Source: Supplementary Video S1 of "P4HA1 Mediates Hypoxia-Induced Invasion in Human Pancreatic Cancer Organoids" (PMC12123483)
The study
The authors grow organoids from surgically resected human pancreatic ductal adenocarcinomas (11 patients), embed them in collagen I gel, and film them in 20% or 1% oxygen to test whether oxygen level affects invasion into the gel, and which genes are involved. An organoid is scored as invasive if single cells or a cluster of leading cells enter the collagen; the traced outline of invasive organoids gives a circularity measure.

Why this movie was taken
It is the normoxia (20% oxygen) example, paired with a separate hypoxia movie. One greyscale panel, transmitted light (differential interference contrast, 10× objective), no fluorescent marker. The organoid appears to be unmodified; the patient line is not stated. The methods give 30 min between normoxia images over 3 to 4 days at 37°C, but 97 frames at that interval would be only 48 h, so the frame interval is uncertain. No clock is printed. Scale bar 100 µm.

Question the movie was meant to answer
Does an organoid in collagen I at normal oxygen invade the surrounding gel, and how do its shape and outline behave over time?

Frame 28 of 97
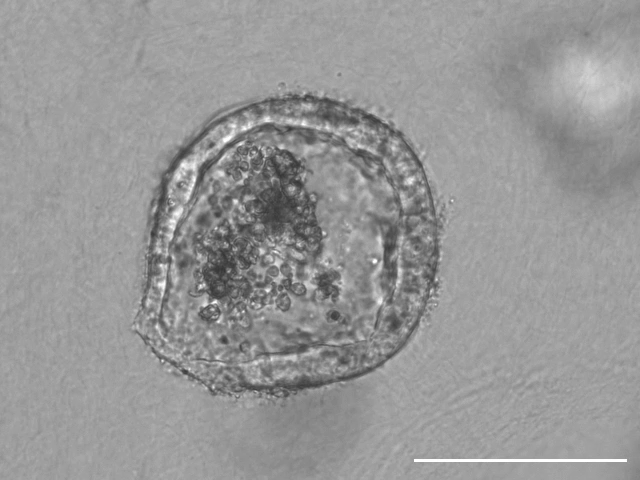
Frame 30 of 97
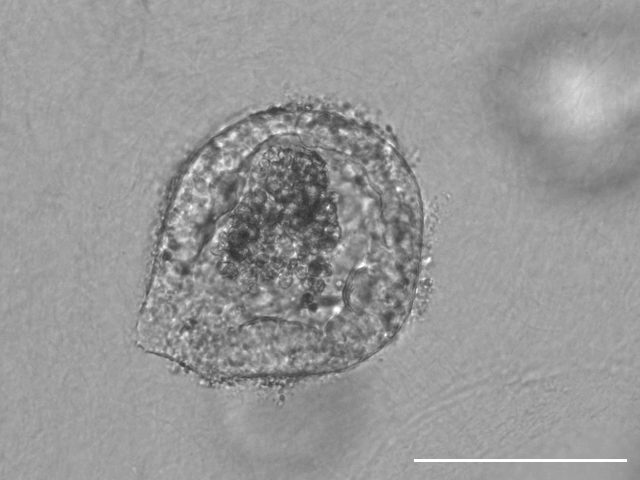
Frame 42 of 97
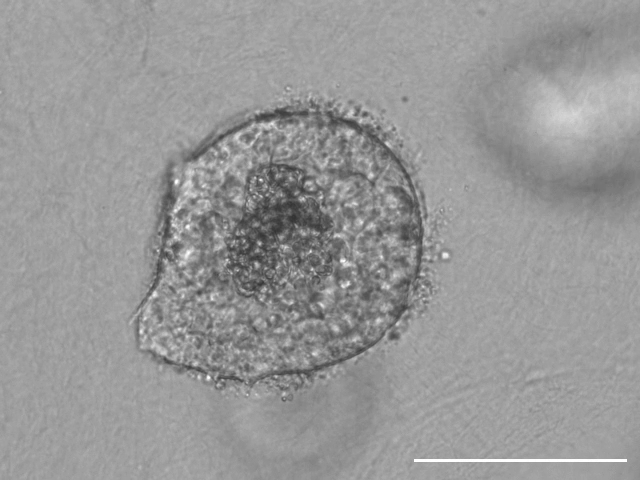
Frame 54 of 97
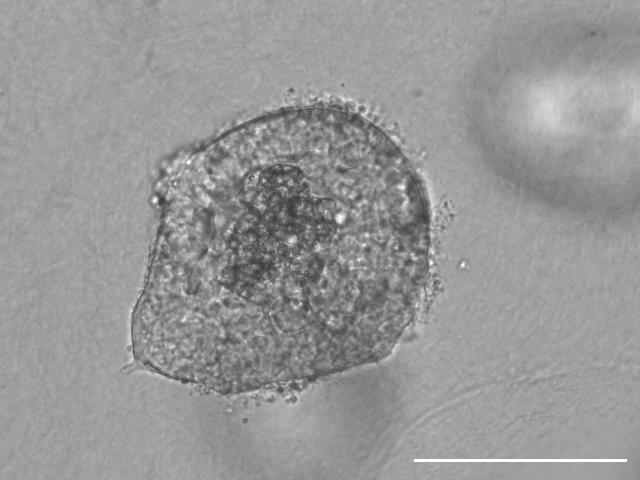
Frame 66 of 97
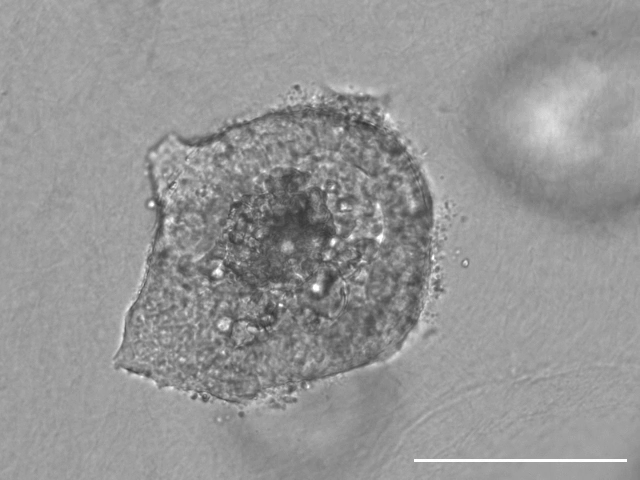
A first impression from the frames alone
Lumen collapse comes before a lasting switch from smooth cyst to protrusive body. Seen: the cyst stays nearly round while inflated. It loses its open lumen within about three frames (28 to 31) and briefly re-rounds (31 to 36). It then becomes angular and sends out lobes, sheets and spikes at several corners until the end. Known: my notes cite other pancreatic organoids in which opening tight junctions collapses the lumen and promotes branching (PMC12807866). Inference: lost luminal pressure and wall stretch may free basal cells to extend, so a leak could act as a morphological trigger at normal oxygen. Only one event is available, and a small beak existed before the collapse, so order does not prove cause.

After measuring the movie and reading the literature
Tumour cysts often deflate around when invasion starts
In five of six movies a hollow ball of pancreatic cancer cells swells and then shrinks at some point before becoming lastingly angular, but the first outgrowth clearly follows the shrinkage in only one of the six, and the organoid that never clearly deflates becomes angular too, so deflation is a frequent companion of invasion whose causal role is untested.

What could not be tested comes first: no cyst was deflated or held inflated, and no organoid that stayed smooth was available, so cause is open. The order test, which could be run, came out against 'collapse first'.

A hollow pancreatic tumour organoid here inflates to 1.42 times its starting outline, then between frames 26 and 32 falls to about 1.12 and its clear cavity disappears. The loss is real: debris in the gel stays put while the wall retreats on two sides, and background sharpness does not change. The body then enlarges to 1.61 times as a cornered shape, and a filled cavity becomes visible again without rounding up. Its outline index does recover partly in the last frames, so the switch is clearer to the eye than in solidity.

A spike and beak stand at the lower-left corner at frames 22-26, before collapse. Collapse blunts the beak, and the same sector later extends steadily. So in this organoid collapse separates a transient protrusion from lasting ones; it does not start protrusion.

Across six movies, one organoid each, five deflate clearly: abruptly in S1, S2 and S5, slowly in S7 and S8. Only S1 and S5 lose the visible open lumen. The first protrusion comes before deflation in two (S1, S2), in the same frames in two (S5, S8), and after it in one (S7, with a lag of about 75 frames). S3 is the exception: after a small early dip it throws a long spike and later many points while its area triples and its lumen stays open. All six end angular, so deflation does not separate outcomes.

The explanation I favour, at only about 35%, is that cysts swell and lose fluid while collagen contact starts protrusion independently, and a slack wall helps protrusions persist. Coincidence is nearly as likely, and protruding cells breaking the seal remains possible. The medium contains cholera toxin, which could favour swelling; that is inference.

The searched text does not mention lumen volume, and Figure 1 plots no lumen or area time course. Supplementary Figure S1 shows invasive organoids with open lumens. Figures 2-5 and Supplementary Figures S2-S5 were not viewed. The principle is known: opening junctions collapses pancreatic organoid lumens and turns about half the spheres to branching, and early deflation is needed for intestinal crypt budding. What remains new is a five-of-six association in selected tumour organoids in collagen.

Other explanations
A. Coincidence of an early swelling transient with time-dependent invasion, 28%. For: 6 of 6 end angular whether or not they deflate; S7's long lag; selected movies. Against: events within a few frames of each other in 4 of 6 (S1, S2, S5, S8) at different frame numbers.
B. Protrusion causes the leak (cells pulling on the gel, or leaving, break the seal), 20%. For: spike first in S1 and S2, sheet and collapse in the same frame in S5. Against: S7 deflates long before its horn; S3 protrudes at length without collapse; no breach seen.
C. Deflation triggers protrusion (first reader), 10%. For: S7 order, and further corners after deflation in 5 of 5 deflating organoids. Against: only 1 of 6 has deflation clearly first; S3 counter-example.
D. Focus or optical artefact, 2%. Against: wall withdraws from stationary debris on two sides, sharpness unchanged.
Remainder, about 5%: other causes, such as contraction of the cell layer squeezing fluid out, which was not measured.

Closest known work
Nearest: PMC12807866 (passages opened): opening tight junctions (cCPE; capsaicin) collapses lumens of embryonic pancreas organoids, and about half the cCPE-treated spheres convert to branching morphology. Same: lumen collapse linked to loss of spherical form. Differs: imposed by drug, embryonic cells, Matrigel, complex lumens and not invasion of collagen.
PMC11999871 (passages opened): in intestinal organoids early lumen volume reduction is required for crypt budding, early inflation impairs it, and re-inflation after budding has negligible effect. Same: shape change that survives refilling. Differs: crypt budding; and here S3 shows reduction is not required.
PMC9445099 (passages opened): murine PDAC organoids in collagen extend branches first and form lumens later, so invasion without prior collapse is known.
PMC11269295 (passages opened): fluid intake and microlumens that swell and deflate in PDAC organoids; no collapse-to-invasion link in those passages.
PMC8419000 (not obtainable; title only, from reference lists): inflation-collapse dynamics in intestinal organoids.
Left as new: spontaneous deflation seen near the onset of collagen protrusion in 5 of 6 patient-derived PDAC organoids filmed, an association only.

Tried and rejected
Circularity from the first mask traces debris and was rejected. The first refined segmentation returned nothing and was rerun at lower resolution. In S7 the mask includes adherent debris, so its solidity (falling from 0.97 to about 0.92 by frame 37) was not used and the horn was timed by eye (~96); the body is slightly angular earlier, from about 60, so the 75-frame lag depends on what counts as a protrusion. In S5 a blunt corner is already visible at frame 6, at maximum area, so 'same frames' could be 'just before'. Lumen area was not segmented; outline area and kymographs are proxies. Protrusion onsets were called by eye, by one unblinded observer. No oxygen or gene comparison is possible. Searches for deflation-triggered cyst invasion found no direct report among returned titles; a limited search.

